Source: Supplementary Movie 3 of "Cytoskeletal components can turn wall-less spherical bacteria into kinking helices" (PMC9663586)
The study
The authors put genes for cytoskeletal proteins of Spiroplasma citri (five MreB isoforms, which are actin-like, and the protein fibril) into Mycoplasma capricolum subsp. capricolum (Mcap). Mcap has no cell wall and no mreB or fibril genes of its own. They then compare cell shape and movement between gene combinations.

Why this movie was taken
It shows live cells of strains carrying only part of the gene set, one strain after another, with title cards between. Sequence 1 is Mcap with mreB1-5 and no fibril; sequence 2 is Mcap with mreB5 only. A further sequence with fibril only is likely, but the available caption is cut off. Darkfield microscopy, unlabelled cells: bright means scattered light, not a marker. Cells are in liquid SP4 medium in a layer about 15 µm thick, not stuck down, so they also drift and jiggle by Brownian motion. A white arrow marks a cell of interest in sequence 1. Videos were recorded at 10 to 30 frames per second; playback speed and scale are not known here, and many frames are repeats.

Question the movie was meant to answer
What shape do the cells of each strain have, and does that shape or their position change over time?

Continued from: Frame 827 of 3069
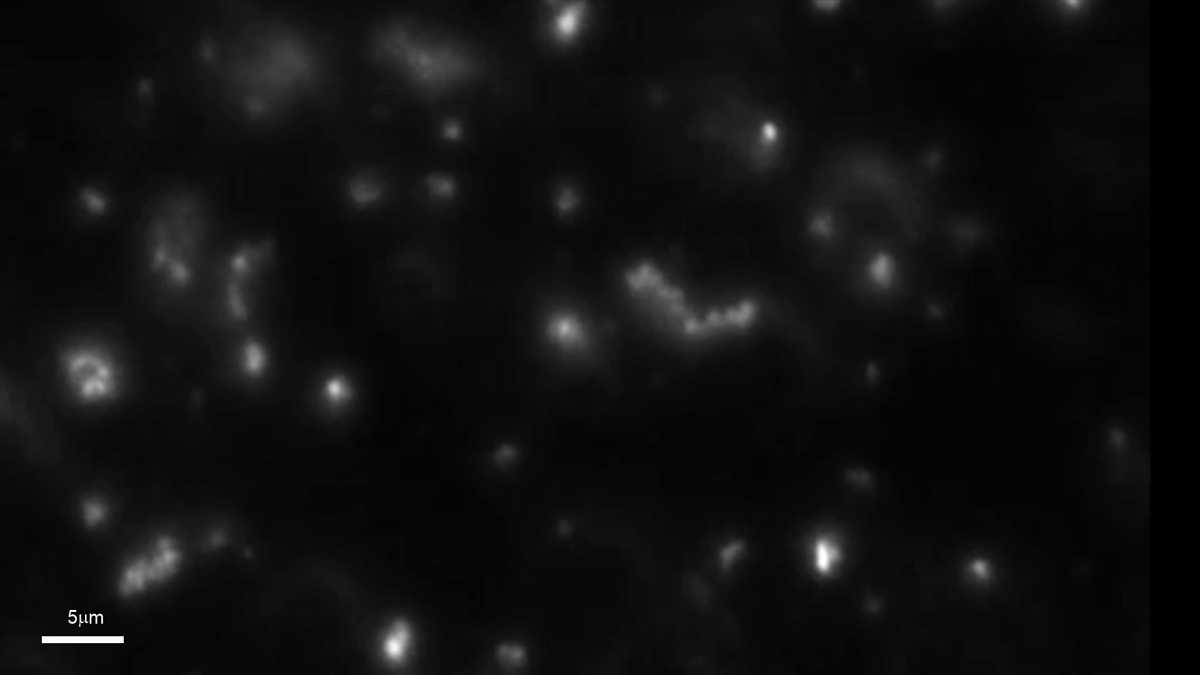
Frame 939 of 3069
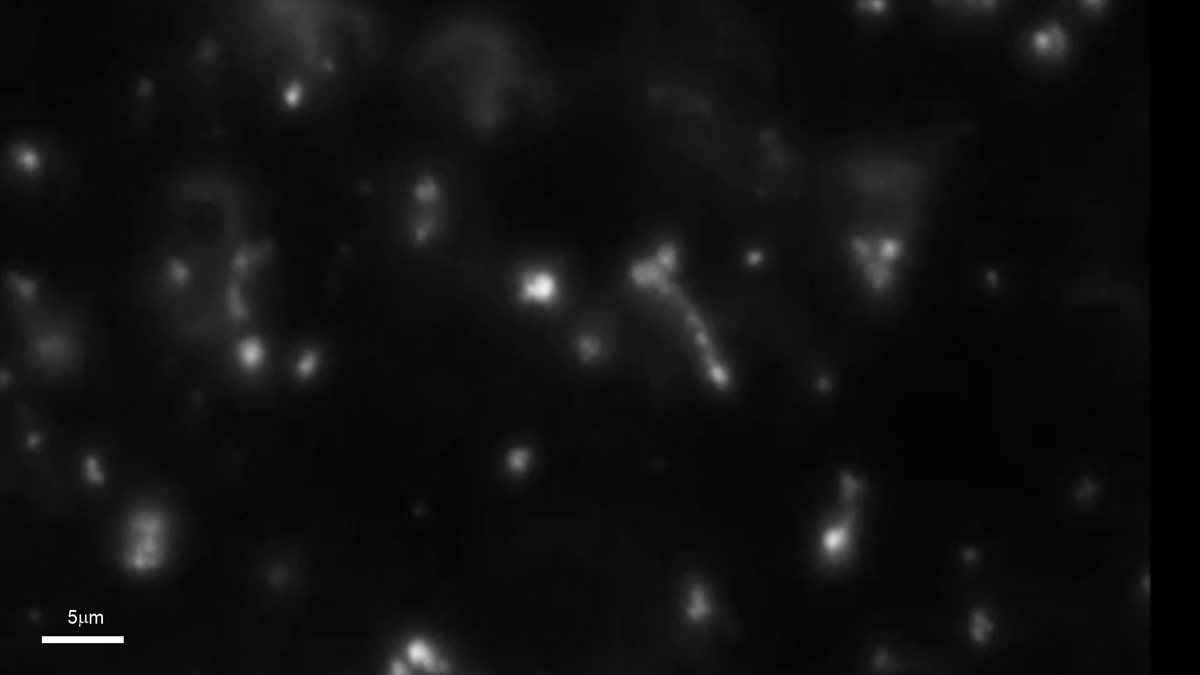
The MreB-built helix reverses its bend again while it pivots about its thick end, as it has done throughout. The arrowed cell's V opens into a shallow arc, then the body bends the opposite way near the middle, straightens, and arches slightly. It finishes with a beaded, gently curved far arm about 7 µm long and a compact fork at the thick end. Over this interval its overall axis swings by about 50°, comparable with the swings of earlier intervals. Because the thick end strays by at most about 1.5 µm and then returns, it is probably tethered, and free swimming cannot be fairly judged in this cell.

A small lobe appears beside the body about 2-4 µm from the thick end, shifts up and down along it, at times looks detached, and by the end lies at the thick end, where it forms the fork. It is probably a small cell lodged against the helix, although a side bulge is possible. Local MreB filament rearrangement could drive the bend reversal, but the swing itself needs no more than Brownian rotation about a tether.

The ring-like neighbour blurs, becomes a bar, then compacts, which supports tumbling and changing focus over active curling. The lobed cell near the scale bar lengthens, curves and shortens again, which could be flexing or tilting.

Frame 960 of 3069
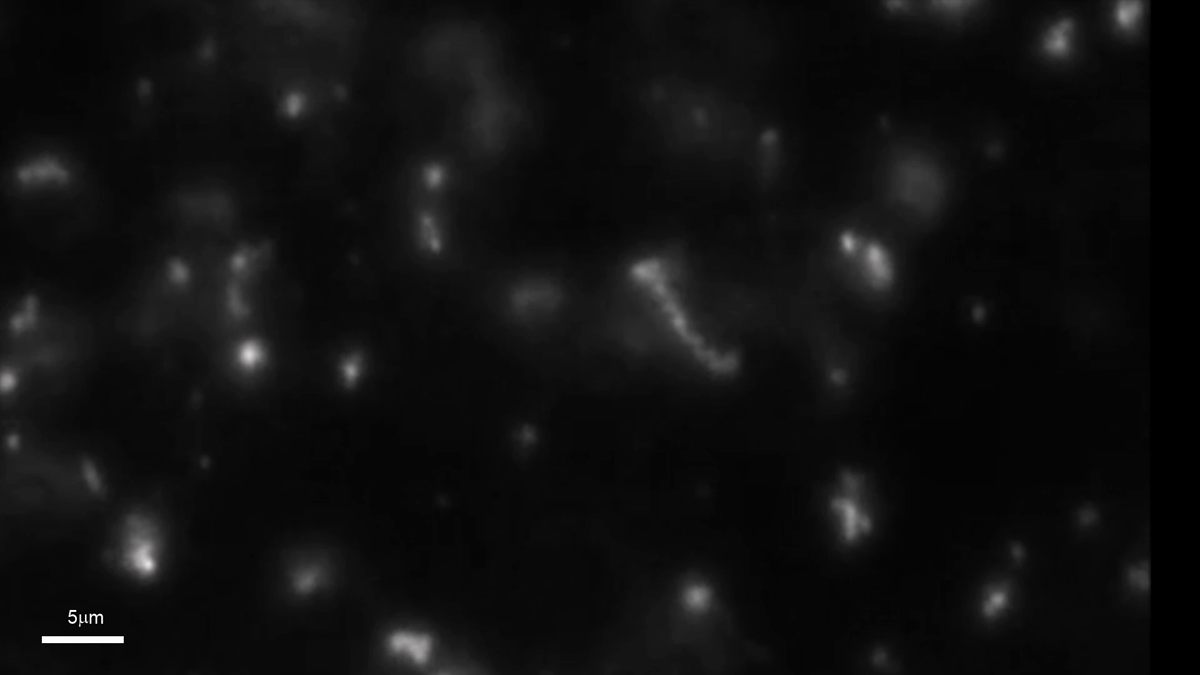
The MreB-built helix makes another paired kink, like the stepped bends it showed earlier. The arrowed cell is first gently curved and then nearly straight, before stepping sideways through two opposed bends about 3 and 5 µm from the thick end. The segments on either side stay roughly parallel and keep their serrated turns. The step then vanishes, leaving one bend about 7 µm along that turns the tip outward, in the same sense as the inner bend had turned. A short domain of altered helicity between two junctions, probably set by rearranged MreB filaments, would give this offset. Rolling alone would not, although thermal buckling could. The last bend may be a kink that travelled outward or a new one, because no intermediate is seen and handedness is unreadable.

The fork at the thick end collapses into one bright mass, as the small body lodged there would do by shifting over the cell end. The thick end stays put, so there is still no net travel. A lobed neighbour shortens and becomes branched in outline, which tumbling could explain.

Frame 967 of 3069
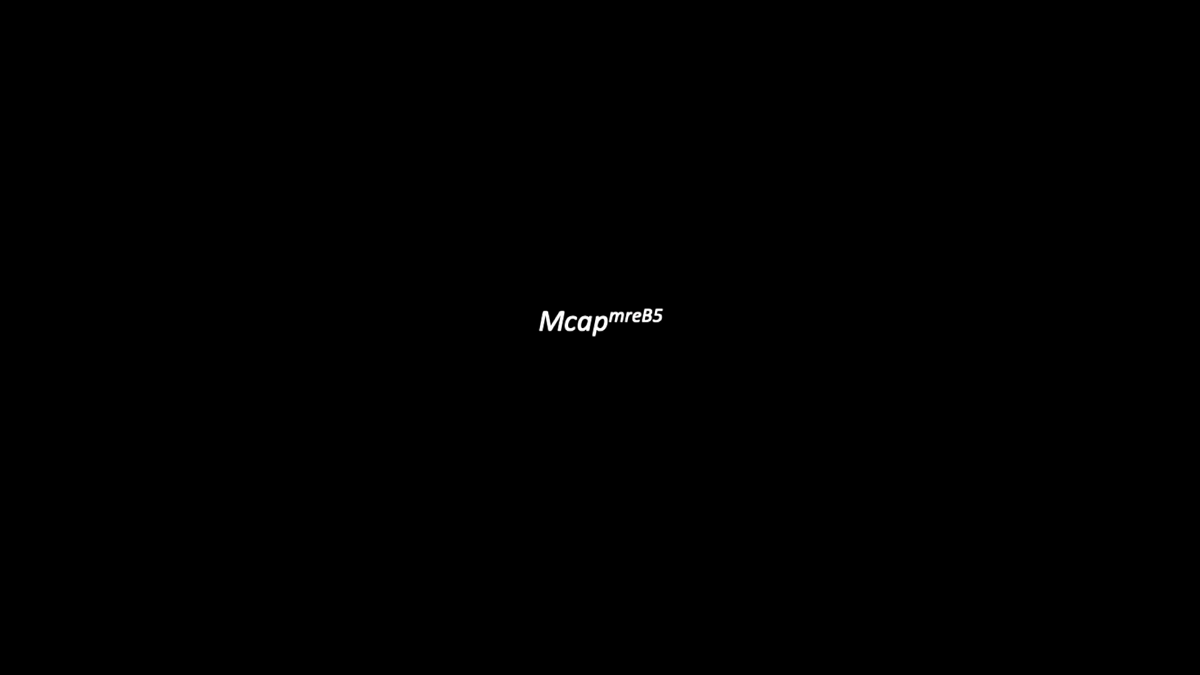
The question now narrows to whether one MreB can do what five did. The first strain's arrowed cell was last seen still helical, with its tip turned outward. It showed that MreBs without fibril can hold a helix that bends and recovers, but its apparently tethered end left propulsion untested.

This strain carries MreB5 alone. In S. citri, a natural strain lacking functional MreB5 is neither helical nor motile, and restoring the gene restores both; purified MreB5 also binds membranes and fibril. MreB5 filaments might therefore curve a mycoplasma by themselves. Against that, S. eriocheiris MreB5 alone left the shape of a synthetic minimal mycoplasma unchanged, whereas pairing it with MreB1 or MreB4 gave helices and swimming (PMC9710875), perhaps because two filament types can work against each other.

Static helices that only drift would suggest that MreB5 sets shape while other isoforms add dynamics. No cells are visible yet, and the card names only the strain.

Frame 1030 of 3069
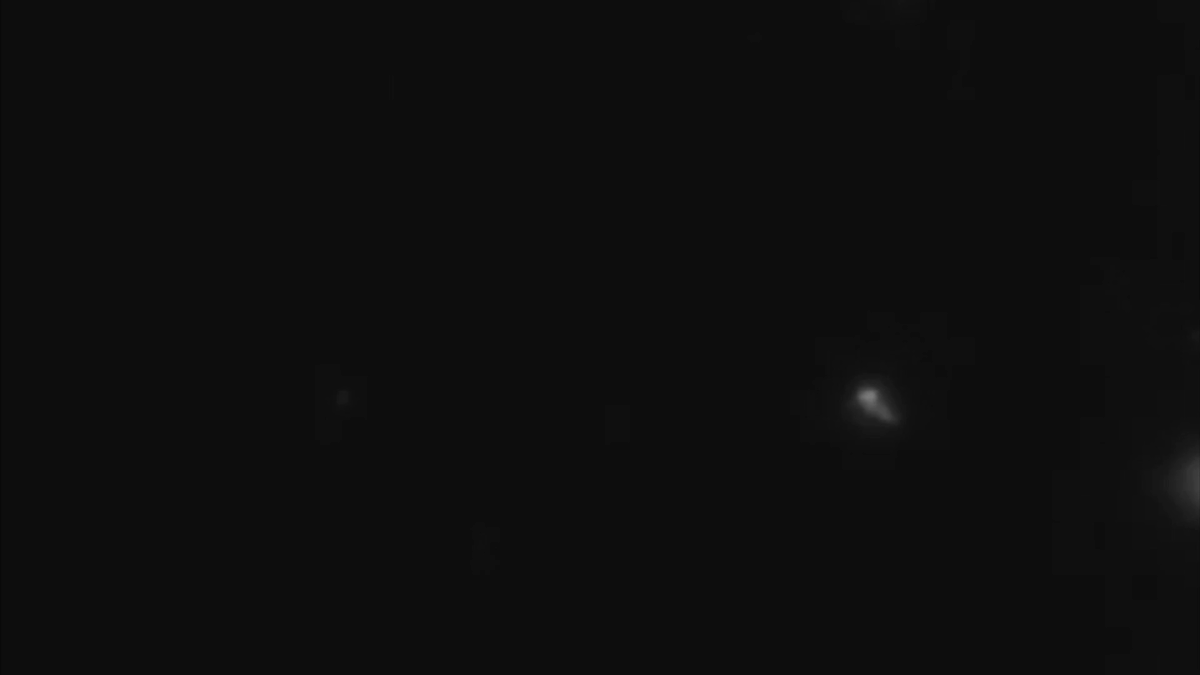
The first MreB5-only cell in view is a bent, tapered filament rather than a plain helix. It appears as a stepped filament nearly 4 µm long and, a moment later, as a compact, brightly scattering head that narrows into a short, dimmer tail, with no regular turns in either view. The head is therefore probably the upper arm of the filament folded or tilted over the body rather than a fixed pole. MreB5 filaments under the membrane could be keeping the cell narrow, since membrane tension and turgor alone favour rounding.

That does not yet show that MreB5 fails to make a helix. A short helix tilted through the liquid layer would look foreshortened, with its turns blurred together, and mycoplasmas without any MreB can also be irregular or tapered. A second, out-of-focus body at the edge of the field is too blurred to give a shape.

This is the strain's first view, and the cell has hardly moved. If the tail lengthens and shows turns as the cell rotates, tilt is the better explanation; if it stays smooth, MreB5 may only be elongating this cell.

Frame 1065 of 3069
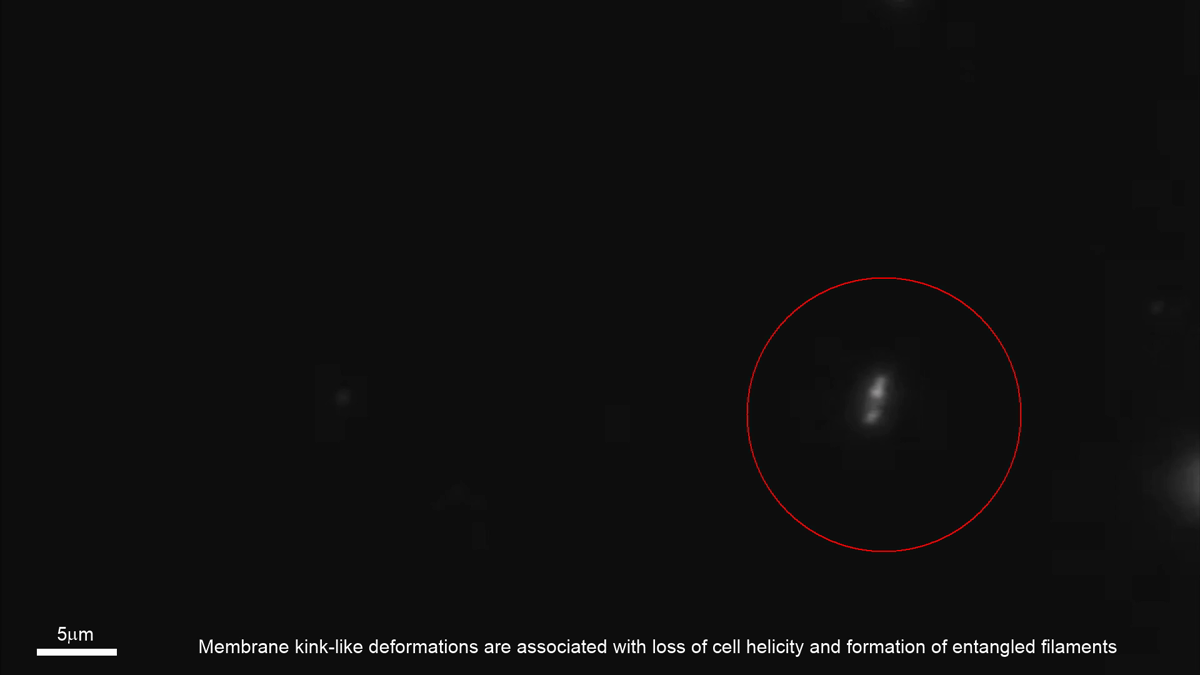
The MreB5-only cell is a short filament whose outline keeps varying, so one isoform is apparently enough to keep this cell elongated. The bright head opens into an arc and then an even, faintly serrated rod about 3 µm long. The cell then contracts in view to two adjoining spots spanning about 2 µm, shows a crosswise bright end with a dim tail, and finishes as an upright beaded filament about 3 µm long. The beads could be helical turns that MreB5 curvature imposes on the membrane, but they are too few and unevenly spaced to establish a helix.

The new text gives the authors' reading: kink-like deformation with loss of helicity and entangled filaments. The crosswise end could be a bend or fold, yet a short helix tumbling through focus would give much the same sequence, and no lasting loss of helicity is visible. The cell stays within about 1 µm, so it shows no directed movement.

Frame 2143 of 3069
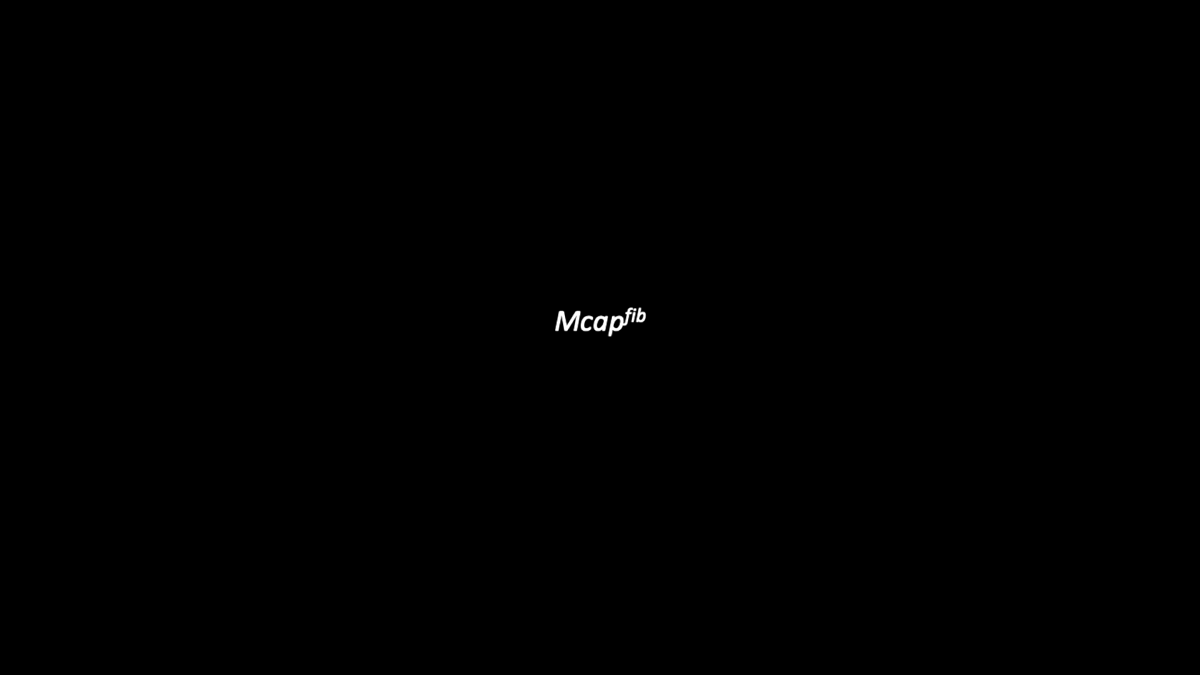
The MreB5-only cell folds up and opens again many times, so one isoform leaves it a soft filament that neither holds a steady helix nor collapses for good. Its visible length swings between about 1.6 and 4 µm. In compact phases it is a bright mass about 2 µm across, a cluster of spots, a V, a hook or a small ring; between them it stretches out again as a smooth or beaded filament of 3-4 µm, and it is a beaded filament almost 3 µm long when last seen. Rings and Vs that wide are better explained by a filament folded on itself than by a thin helix seen end-on, although tumbling must add to the shortening. This supports the authors' loss of helicity and entanglement, but as a reversible state. Bends driven by MreB5, unrestrained by fibril, could crumple the cell; passive thermal folding of a floppy body would do so too.

The cell wanders over about 9 µm, first one way and then back, and its spread grows in proportion to elapsed time, as diffusion predicts, so drift and Brownian motion suffice.

The next strain carries fibril alone, testing whether the presumed elastic backbone can shape cells without any MreB. No cells are visible yet.

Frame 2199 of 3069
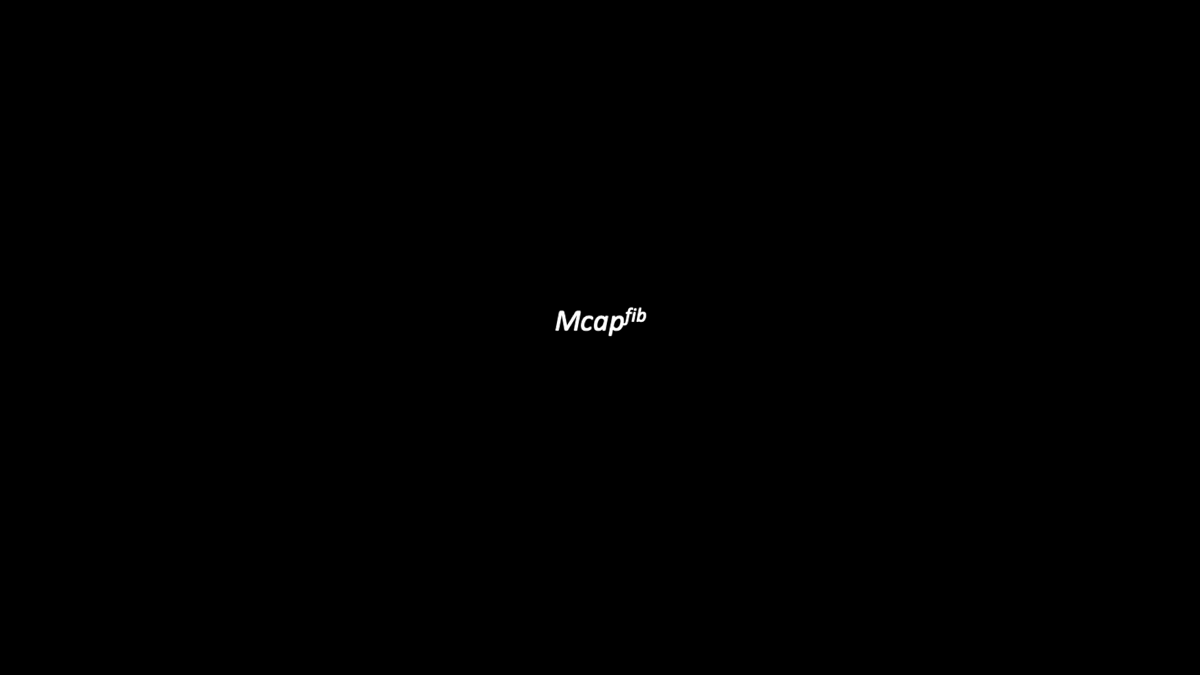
The fibril-only strain has not yet shown a cell, since the title card is unchanged, so nothing can be said about its shape or movement.

Fibril is a different kind of filament from MreB. It is found in spiroplasmas and is not an actin relative, and its filaments are not known to be driven by ATP. In other work, ribbons isolated from Spiroplasma keep a helical form with a pitch close to that of the cell (PMC9582952), and fibril expressed alone made a synthetic minimal mycoplasma helical, with turns about 0.7 µm apart (PMC9710875), so fibril can impose a helix passively. Against that, the natural S. citri strain without functional MreB5 is not helical, perhaps because there fibril needs MreB5 to couple it to the membrane.

If fibril alone suffices here, these cells should be helices that keep their turns but do not kink. Rounded or irregular cells would mean that it needs MreB to shape the membrane, or that it assembles poorly in this host.

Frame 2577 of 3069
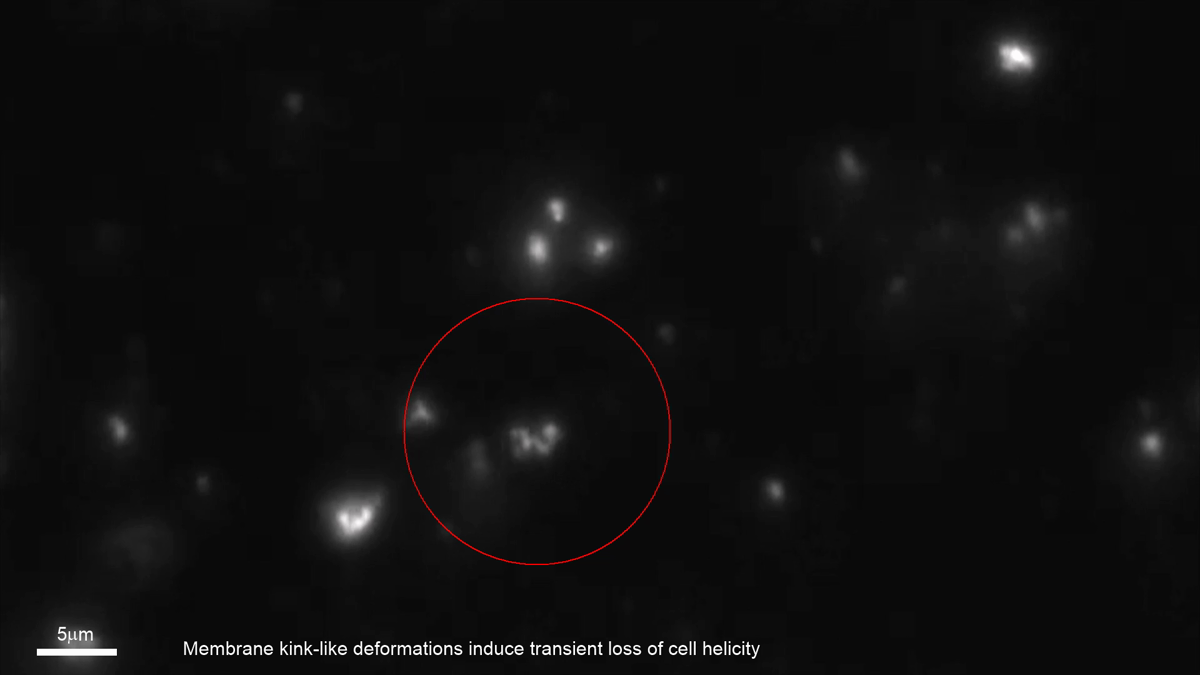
Fibril alone can apparently give a mycoplasma a short helix: the circled cell first appears as a filament about 4 µm long with roughly four serrations, about a micrometre apart. Fibril ribbons under the membrane probably impose this curvature, so loss of helicity in the natural MreB5-deficient strain need not mean that fibril cannot shape a cell.

The helix is changeable, contrary to my expectation that its turns would persist. It becomes a compact bright body, reappears as a nearly smooth rod about 4 µm long, regains its beading while turning, and ends as a zigzag nearer 3 µm long with wider offsets. End-on tumbling explains the compact view and defocus may hide turns in the rod, but tilt alone would not deepen the zigzag, which suggests real bending or coiling. This fits the authors' transient loss of helicity; without MreB, thermal flexing of an elastic ribbon seems likelier than ATP-driven kinking.

The cell wanders only about 2 µm, with no directed swimming, while most neighbours are compact or lobed, so helicity is not uniform.

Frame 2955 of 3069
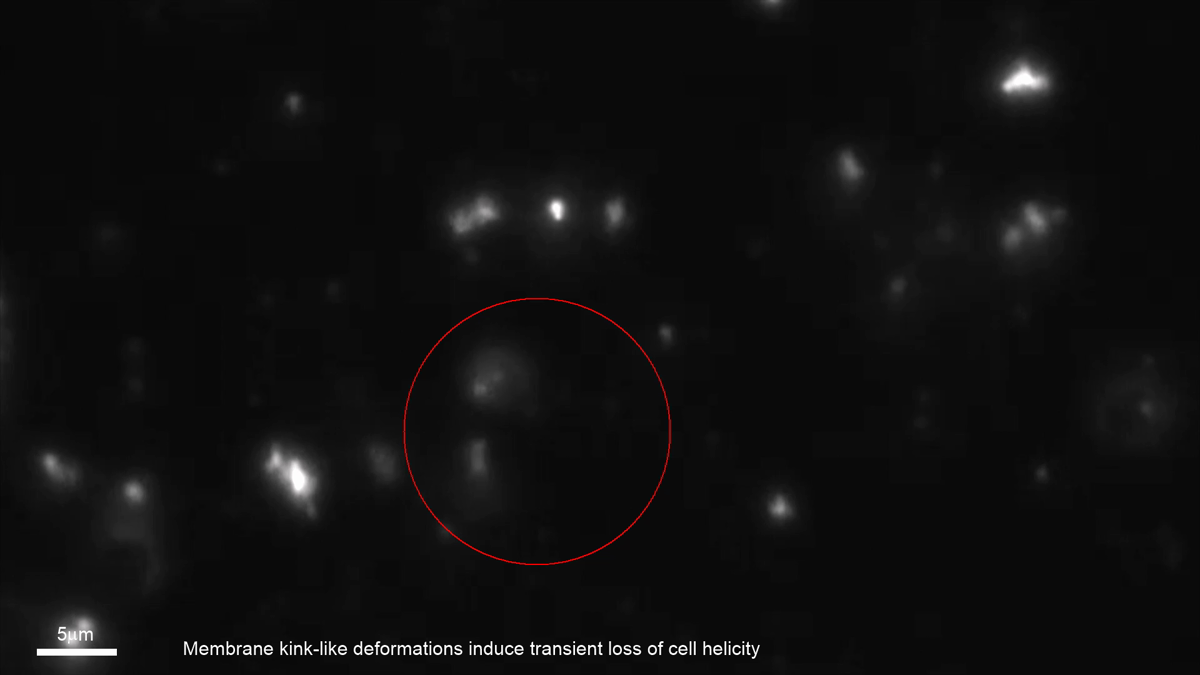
Fibril alone lets this mycoplasma lose its helix and recover it more than once, which fits an elastic ribbon springing back under the membrane. The circled cell's zigzag straightens into a filament nearly 4 µm long, with four or five regular beads about a micrometre apart. It shrinks to a bright compact body and stretches out beaded again. It then folds into a lobed clump about 2.5 µm long before the beads return, first along about 3 µm and then, after the cell reorients, along about 4 µm with a slight curve.

The clump's sideways lobes suggest folding, whereas the smooth compact body could be the helix seen end-on. The restored spacing suggests the ribbon holds a preferred curvature that deformation does not erase. With no MreB present, thermal bending is the simplest cause, and no travelling kink is seen.

The cell wanders a few micrometres with reversals, then blurs into a disc as it leaves the focal plane, so its final shape is unreadable. Brownian drift suffices; a faint neighbour within the circle stays put, so the whole field is not flowing. Nearby cells overlap and separate as they drift.

